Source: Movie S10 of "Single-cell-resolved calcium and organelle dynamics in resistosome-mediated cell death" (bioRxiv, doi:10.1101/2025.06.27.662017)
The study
The authors use a copper-inducible system in Nicotiana benthamiana leaves to switch on the plant immune receptor NRC4, which is known to lead to hypersensitive cell death, and film calcium, organelles, cytoskeleton and membranes in living cells.

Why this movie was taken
It follows plastids. Leaves transiently express the receptor Rpi-blb2, copper-inducible effector AVRblb2 (which activates NRC4 through Rpi-blb2), NRC4-GFP and proRubisco-RFP. Copper was applied two days after infiltration, followed by confocal imaging. Left panel: proRubisco-RFP, plastid stroma marker (magenta). Middle: plastid chlorophyll autofluorescence, reporting thylakoids (cyan), with NRC4-GFP (yellow). Right: merge of all channels. The printed clock (read as h:min:s) runs from -00:04:37 to 00:06:26, about 6.4 s per frame; time zero is a reference point the authors set from the NRC4-GFP signal, not the time of copper addition. Scale bar 20 µm. Whether the plants were wild type or an nrc mutant is not stated for this movie.

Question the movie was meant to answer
Do the movement, shape, and stromal and thylakoid signals of plastids change around NRC4 activation, and if so how and when relative to the NRC4-GFP signal?

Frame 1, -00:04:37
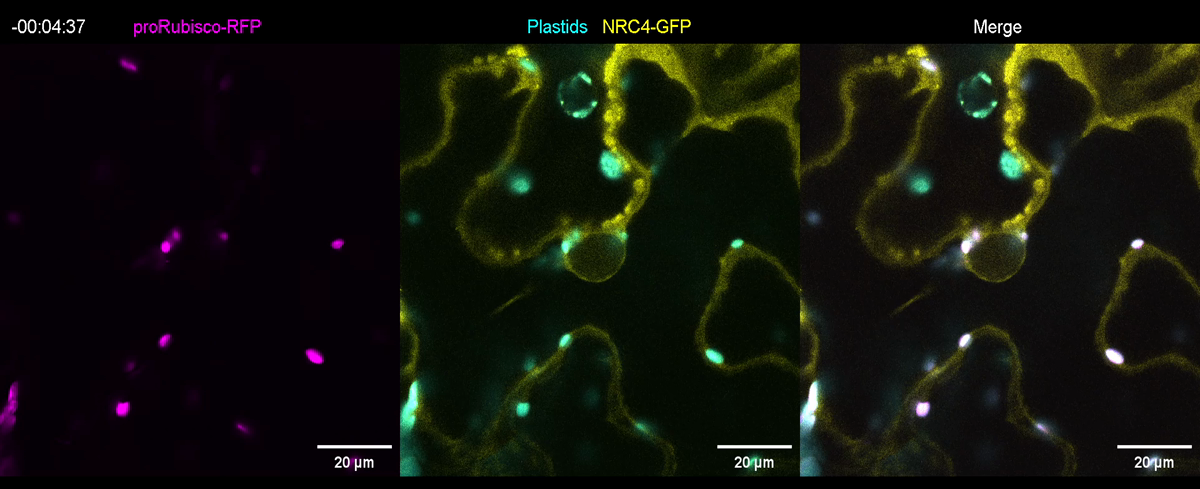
These are leaf epidermal cells, where a large vacuole presses the cytoplasm into a thin layer carrying plastids and the nucleus, and streaming normally moves these organelles along actin. Copper induces AVRblb2, which the sensor Rpi-blb2 detects, and the sensor then activates the helper NRC4. In other work, activated NRC4 assembles into a resistosome at the plasma membrane that admits calcium and leads to cell death. The film asks whether plastids keep their position, shape, stroma and thylakoids through that switch.

One large, lobed pavement cell probably fills most of the field: its dark vacuole runs without a break from the upper-left lobe past a probable nucleus, dim inside with a brighter rim, to the upper-right lobe. Other cells press into it from below and from the right. NRC4-GFP forms a thin cortical layer, and compact oval plastids about 3–5 µm long carry both proRubisco-RFP and chlorophyll, so stroma and thylakoids are together. A thin streak near the nucleus is probably a transvacuolar strand.

Across the cortex, between the two upper lobes, lies a different cell. Its border with the large cell is brighter and beaded for NRC4-GFP, and its rounded plastids show chlorophyll but little RFP. One is a roughly 10 µm sphere with chlorophyll confined to peripheral patches. These plastids may have swollen and lost stroma in a cell further into the response, although uneven transient expression could also explain the missing RFP. Movement cannot be judged yet.

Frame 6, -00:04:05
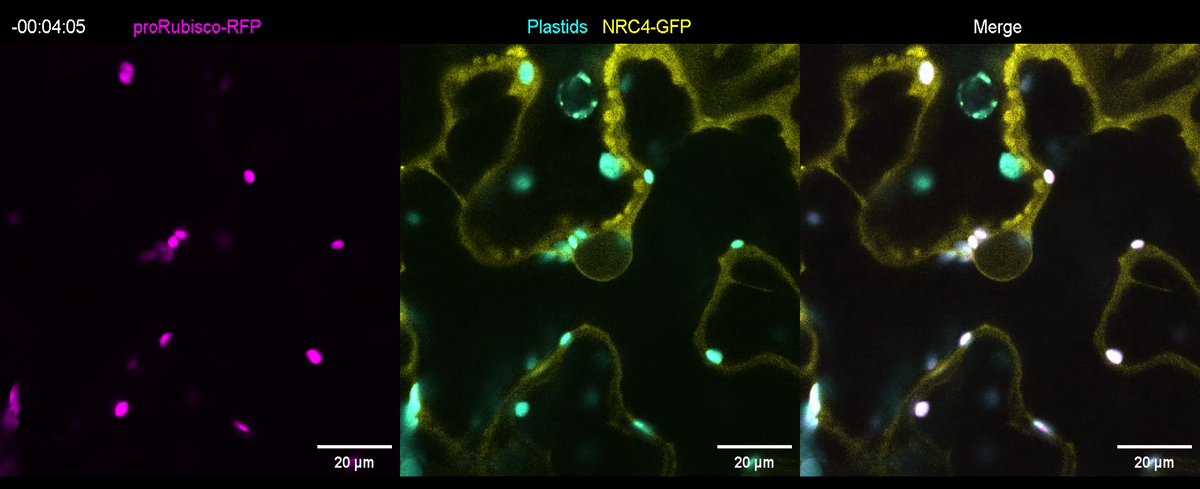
The cytoplasm still streams and remodels around most intact plastids about four minutes before the reference point. At the bend of the beaded cortex, a plastid carrying both proRubisco-RFP and chlorophyll came into the optical plane by -00:04:17, having been only a faint blur, and then stayed put. The plastid at the upper-left lobe turned and settled deeper into its pocket of cytoplasm. The thin strand near the nucleus swept toward it and was gone within about 13 s, while new strands formed in the large cell's upper-left lobe and in the right-hand cell. Such fast remodelling is typical of actin-driven streaming, so these cells are probably still energised.

The swollen, RFP-poor plastids barely moved, and the patchy sphere kept its shape, so whatever altered them is not progressing at this timescale. The newcomer keeps its stroma a few micrometres from one of them, but it lies on the nucleus side of the cortex and so probably belongs to the large cell; uneven expression in the neighbour remains possible. NRC4-GFP shows no clear change in pattern.

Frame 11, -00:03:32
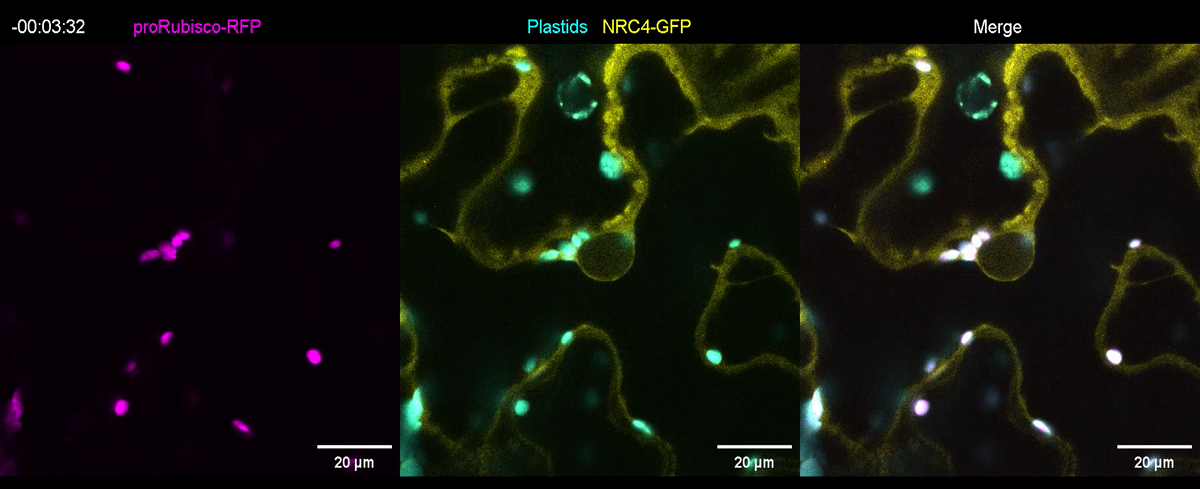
Intact plastids are still being carried through moving cytoplasm more than three minutes before the reference point. The plastid at the bend of the beaded cortex fades from -00:03:45 and is gone six seconds later. It loses proRubisco-RFP and chlorophyll together, so it probably left the optical plane rather than leaking stroma. The upper-lobe plastid also dims in both signals, then reappears by -00:03:32 lying flat against the lobe, as expected of an intact organelle tilting or moving in depth. Beside the nucleus, a blurred plastid sharpens into a compact, RFP-filled body while the cluster holds together, perhaps through actin tethering; in N. benthamiana, actin around the nucleus anchors clustered chloroplasts during immunity (PMC5815851).

Cytoplasmic strands also keep rearranging: a sheet narrows the large cell's upper-left vacuolar lobe, and the strand on that lobe's flank is replaced by one lower down. The swollen, RFP-poor plastids hold their shape and place, so they may be already damaged or belong to an untransformed cell. NRC4-GFP remains beaded along the same cortex, with no clear redistribution.

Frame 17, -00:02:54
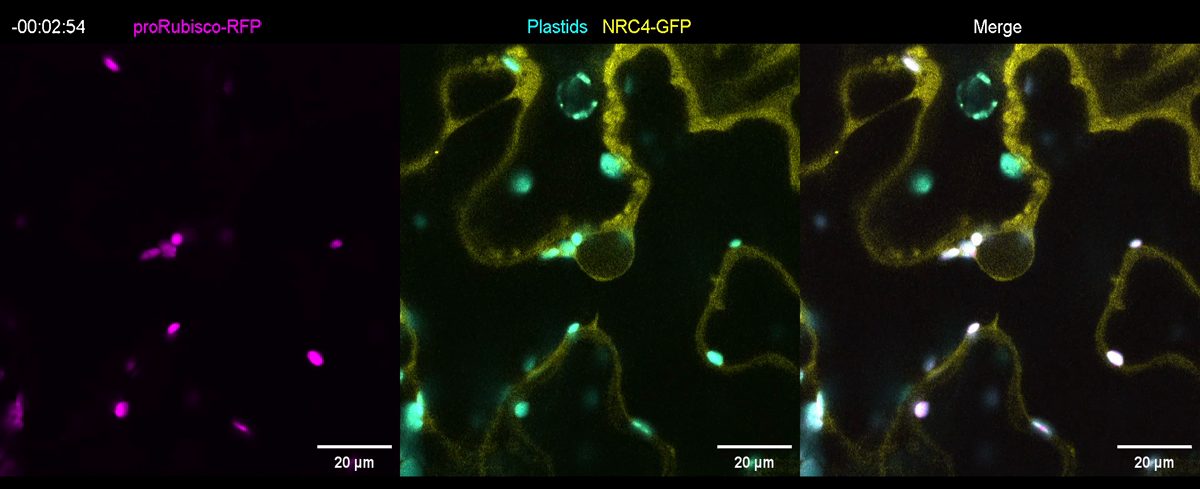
Actin-driven streaming probably still works nearly three minutes before the reference point: plastids pivot and slide intact while the strands around them come and go. The upper-lobe plastid dims briefly, then turns from lying flat to oblique and shifts about 3 µm along its lobe, with proRubisco-RFP and chlorophyll moving together. Beside the nucleus, one plastid of a touching pair fades in both signals by -00:03:07, leaving a compact, round neighbour. It probably sank out of the optical plane, since stromal leakage would spare chlorophyll.

The strand crossing the right-hand cell is lost within six seconds, leaving short stubs, while a separate spike points outward from the same border into the large cell's vacuole. The left-flank strand retracts into the cortex. At the crest over the lower neighbour, the large cell raises a fresh spike of cytoplasm into the same vacuolar space that the nucleus projects into, so two cells meet along each of these borders and both stream. The RFP-poor plastids lie across the cortex from that vacuole, in a neighbouring cell that may be poorly transformed. They remain static, and NRC4-GFP stays beaded along the same cortex.

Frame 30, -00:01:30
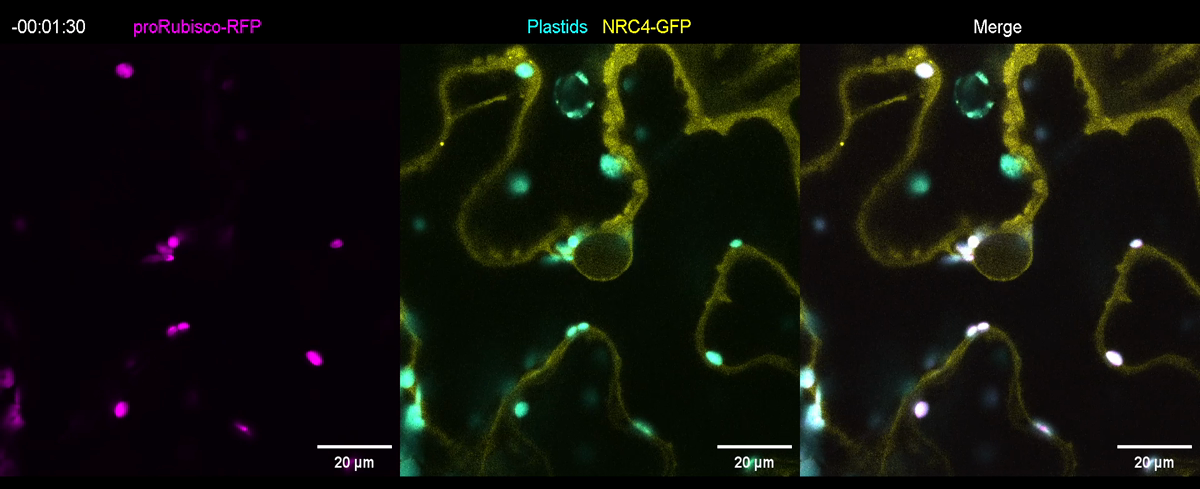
Streaming probably still carries intact plastids through the cytoplasm a minute and a half before the reference point. At the large cell's crest over the lower neighbour, the spike of cytoplasm is withdrawn within 13 s, and the single plastid there becomes a touching pair by -00:02:28 that then stays parked. Both members carry proRubisco-RFP and chlorophyll. A second plastid probably moved into the optical plane, or a constricted, dividing plastid turned side-on; division itself would be far too slow to see here. The upper-lobe plastid turns to a rounder profile, probably end-on, without losing either signal.

The right-hand cell regrows a strand that reaches about 10 µm by -00:02:15 and has shrunk to a stub by -00:01:30. The upper-lobe strand now ends free, through breakage or tilting out of plane. The plastids beside the nucleus shuffle but stay clustered. The RFP-poor plastids and beaded NRC4-GFP show no clear change, and a single small dot on the upper-left cortex is the only clear NRC4-GFP spot, so nothing yet marks the switch.

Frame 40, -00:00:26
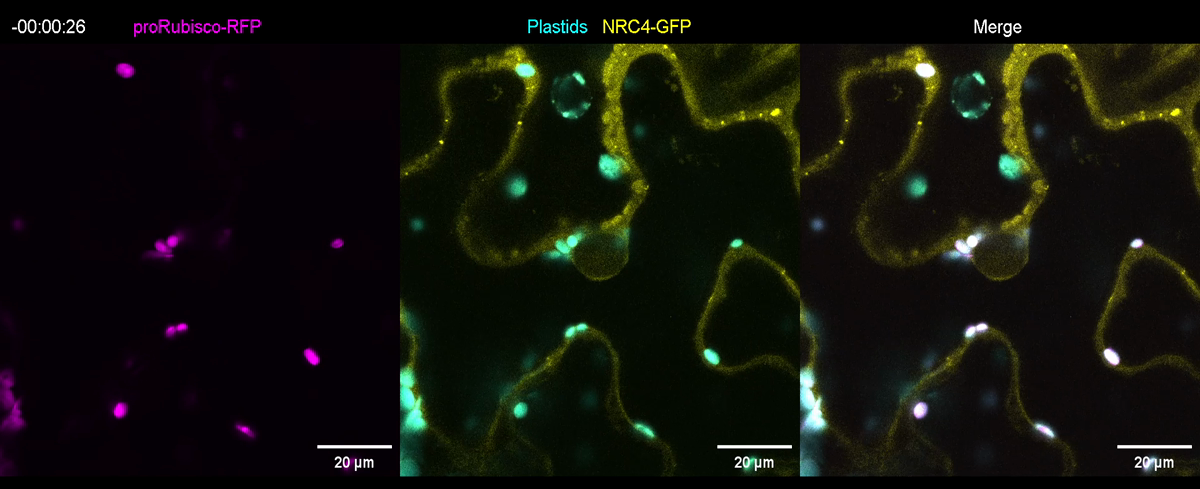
The NRC4 switch probably begins here in the large cell: NRC4-GFP starts gathering into puncta as that cell's cytoplasmic strands collapse, while its plastids keep both signals. From about -00:01:05 to -00:00:40 bright dots appear along the flanks of the upper-left lobe, where only one was obvious before. Others follow along the upper-right cortex between about -00:00:46 and -00:00:20, and the smoother layer between dots looks dimmer. These borders enclose one continuous vacuole, so the spread is across one cell. This fits NRC4 moving from a diffuse pool into clusters, as described for activated NRC4 in other work, though the dots alone do not prove resistosome assembly.

The upper-left strand thins and is gone by -00:00:52, leaving small fragments, and similar specks drift in the same cell's upper-right vacuolar lobe. No strands regrow there, which suggests failing actin support; in a companion film of LifeAct-labelled cells, actin cables present at -01:43 are broken up by 00:25. At the right-hand border, spikes on both sides flatten for now. Most plastids are nearly parked, with only slight shifts beside the nucleus, and retain proRubisco-RFP and chlorophyll, so arrest seems to precede any stromal loss. The RFP-poor plastids remain unchanged.

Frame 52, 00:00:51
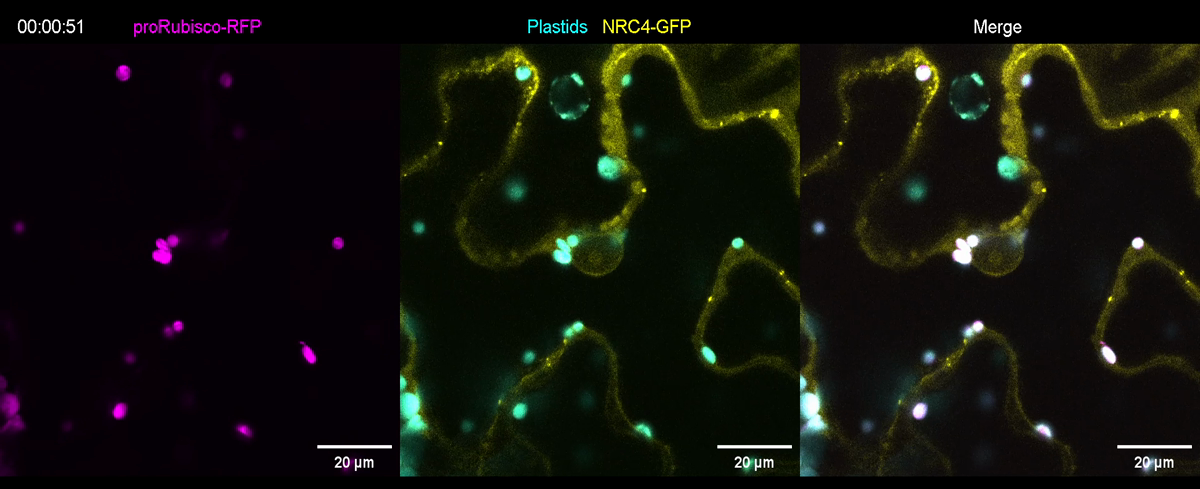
NRC4 clustering spreads around the large cell's whole outline, and its plastids begin to round up. NRC4-GFP puncta appear where it borders the right-hand cell by -00:00:20, along the crest flank over the lower neighbour from about then to 25 s, and around the upper-left lobe's crest between about 12 and 38 s. Together with the earlier dots, the clustering takes under two minutes and looks like one cell's response; dots on shared borders cannot show that the neighbours have switched. They hold position and brighten, so they are probably cortical assemblies rather than streaming vesicles. The last specks in the vacuolar space disappear by about 13 s, and no strands regrow in this cell.

Plastids move little but change shape. Between about -00:00:20 and 00:00:06 the plastid at the tip of the right-hand border and one at the crest go from oval to nearly round, their width-to-length ratio rising from about 0.6–0.7 to 0.9, and the upper-lobe plastid rounds as well. The right-hand cell's own lower plastid stays elongated, near 0.5, so chance tilting is an unlikely full explanation; lost cytoskeletal tension or swelling fits better. Visible plastids keep proRubisco-RFP and chlorophyll. By 51 s the right-hand cell's lower plastid has a short RFP-filled tip lacking chlorophyll, possibly a stromule, which accompanies immunity but is also induced by Agrobacterium itself (PMC4062310).

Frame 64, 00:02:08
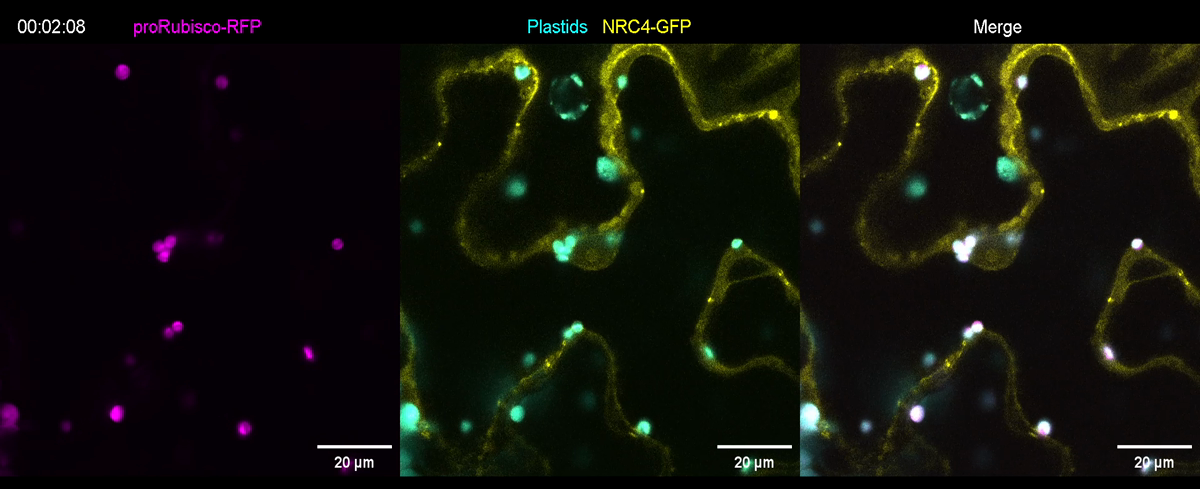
The large cell's plastids keep rounding up after the NRC4 switch, and stroma and thylakoids separate inside them. Beside the nucleus, the elongated, overlapping plastids resolve into a cluster of compact, nearly round bodies by about 01:30, and the plastid on the crest's far flank goes from flat to nearly round between 00:51 and 01:30. In the upper-lobe and crest plastids, proRubisco-RFP now caps one side while chlorophyll shifts to the other: their centres, about 0.1–0.2 µm apart before the switch, are now about 0.5 µm apart. No such separation develops in the right-hand cell's elongated plastid, so swelling that leaves a pool of stroma beside the thylakoids is likely, though some tilting may contribute. The possible stromule is gone within about 26 s, and its plastid later dims in both signals, suggesting movement out of plane rather than leakage.

NRC4-GFP puncta persist in place along the cortex, as expected of stable assemblies. The nucleus flattens and shows an inner ring, perhaps around the nucleolus, though a changed optical section could explain both.

The right-hand cell raises a spike by 01:56 and a strand spans it by 02:08. It is a separate cell that still streams, in contrast to the large cell, where no strand returns. The RFP-poor plastids remain essentially static.

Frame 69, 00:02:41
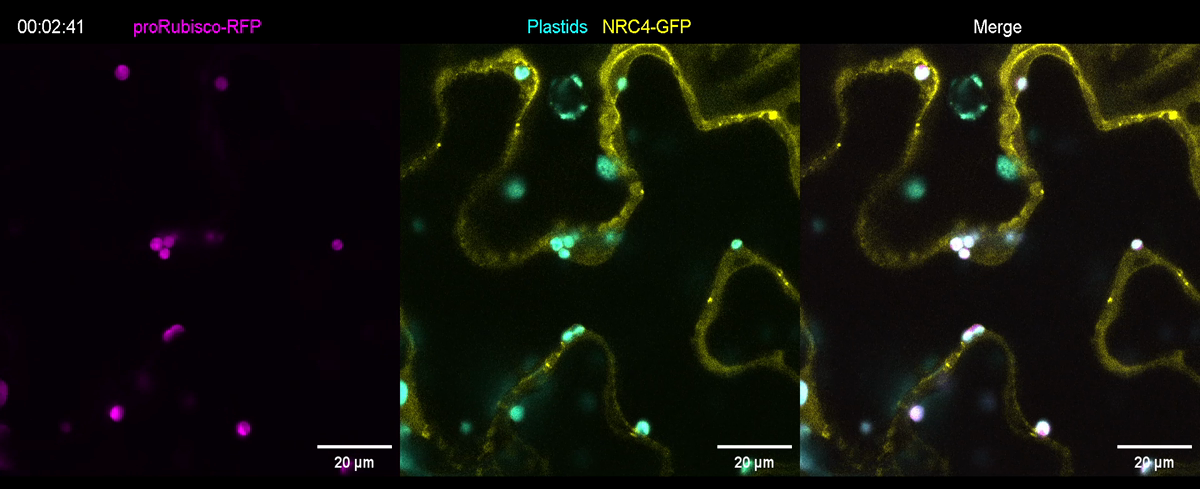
The large cell probably begins to lose stroma from its plastids now. A slightly out-of-focus plastid in the upper-right lobe loses its proRubisco-RFP between 02:21 and 02:28, while a trace of its chlorophyll remains, and in the same six seconds RFP appears in the pocket of cytoplasm beside it. RFP haze also spreads along the crest flank by 02:21, as a blurred plastid there fades from 02:08; its chlorophyll fades too, so its own rupture is less certain. Soluble stroma reaching the cytoplasm points to broken plastid envelopes about two and a half minutes after the reference point.

Beside the nucleus, the clustered plastids separate slightly into distinct round bodies that keep RFP. The pair at the crest shifts into one elongated profile, with RFP still capping its outer side.

The right-hand cell still streams. Its spanning strand slides toward the tip by 02:15 and merges into the cytoplasm there by 02:21, and a new spike rises from the lower cortex by 02:34. The plastid at its lower bend drops out within about six seconds in both signals, so it probably moved in depth, as does a large plastid in another cell at the far left between 02:28 and 02:41. NRC4-GFP puncta hold their places, and the RFP-poor plastids stay put.

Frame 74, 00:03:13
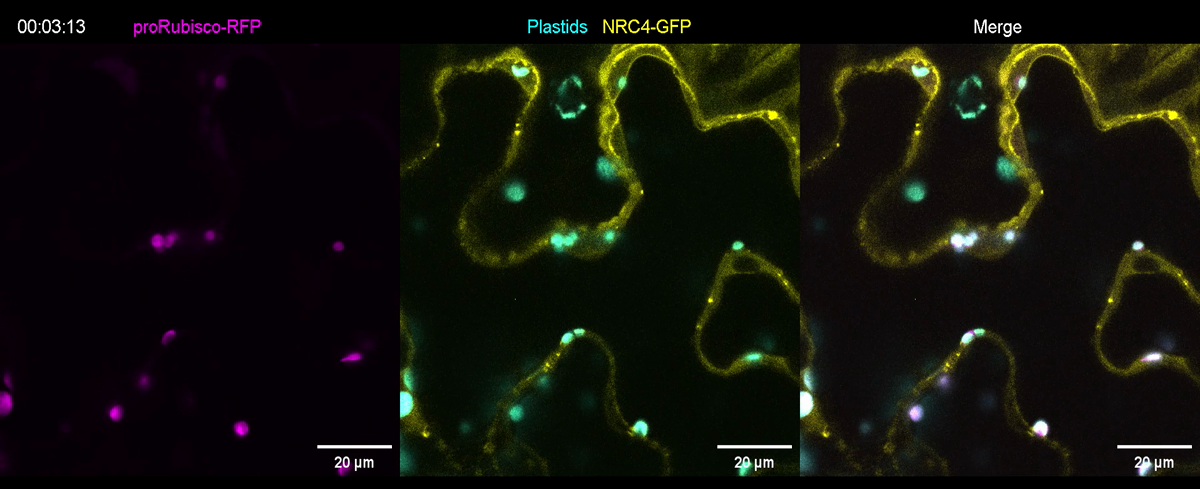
Plastids in sharp focus now empty abruptly, confirming that the large cell's plastids are rupturing. The upper-lobe plastid is filled with proRubisco-RFP at 02:47 and has lost it by 02:53, and RFP haze fills the pocket of cytoplasm around it. Its chlorophyll stays bright and in place but changes from a round body to a folded crescent, as if the thylakoids relaxed once the swollen envelope gave way. Leaving the optical plane would have dimmed both signals, and bleaching would not empty one plastid in six seconds.

At the crest, one member of the pair empties in the same six seconds and keeps its chlorophyll. Its partner still holds stroma, but by 03:13 its RFP has shrunk to a dim crescent, so it may be following. Two plastids about 80 µm apart failing together suggests a stress shared across the cell. This makes stromal loss more plausible for the older RFP-poor plastids too.

The right-hand cell contrasts with this. An intact, elongated plastid slides along its lower cortex into focus by 03:13, and a thin strand encloses a pocket at its tip, so streaming continues there. NRC4-GFP puncta hold their positions.

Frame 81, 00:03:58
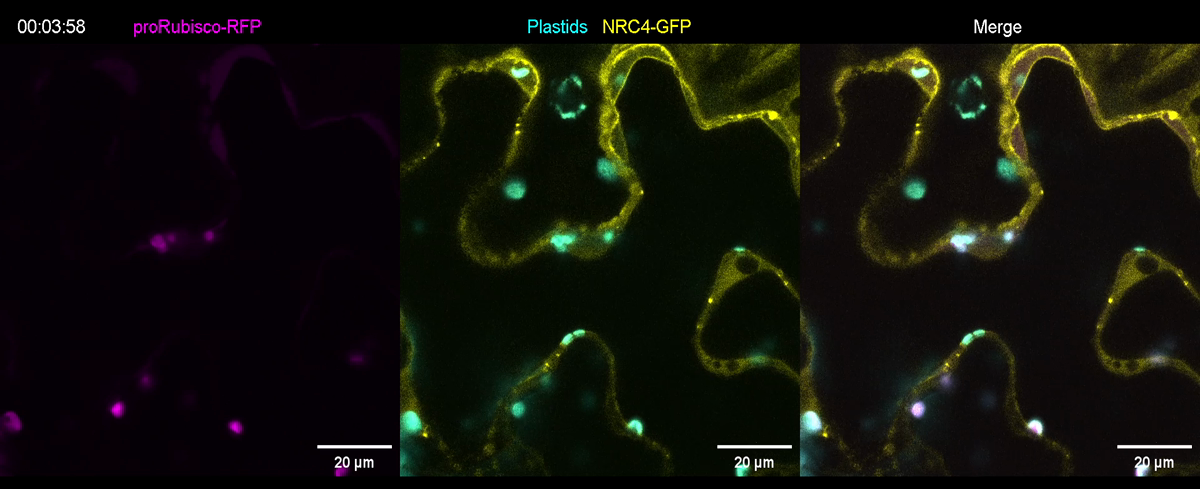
Stromal loss spreads through the large cell, one plastid at a time. The upper-right lobe plastid empties of proRubisco-RFP by 03:19, as RFP haze brightens in the cytoplasm there; some chlorophyll remains, though it blurs. At the crest the remaining RFP crescent is gone by 03:26, while chlorophyll persists in both members, and one plastid of the nuclear cluster has also emptied by then. The plastid at the tip of the right-hand border follows between 03:32 and 03:45, its chlorophyll collapsing to a thin cap. Abrupt emptying with released RFP favours envelope rupture, probably after ionic or osmotic stress.

The haze runs round the large cell's cytoplasm, past the nucleus and along the crest, and now also lines the outer side of the right-hand border. The emptied tip plastid therefore probably belongs to the large cell, not to the right-hand one. The vacuole stays dark, so the tonoplast probably still holds.

The right-hand cell's own cytoplasm, inside that border, keeps remodelling: its tip pocket rounds up, and small dark compartments, perhaps vacuolar lobes, appear in its lower cytoplasm. Its lower plastid blurs in both signals, suggesting movement in depth, and no plastid there is seen to empty. NRC4-GFP puncta persist.

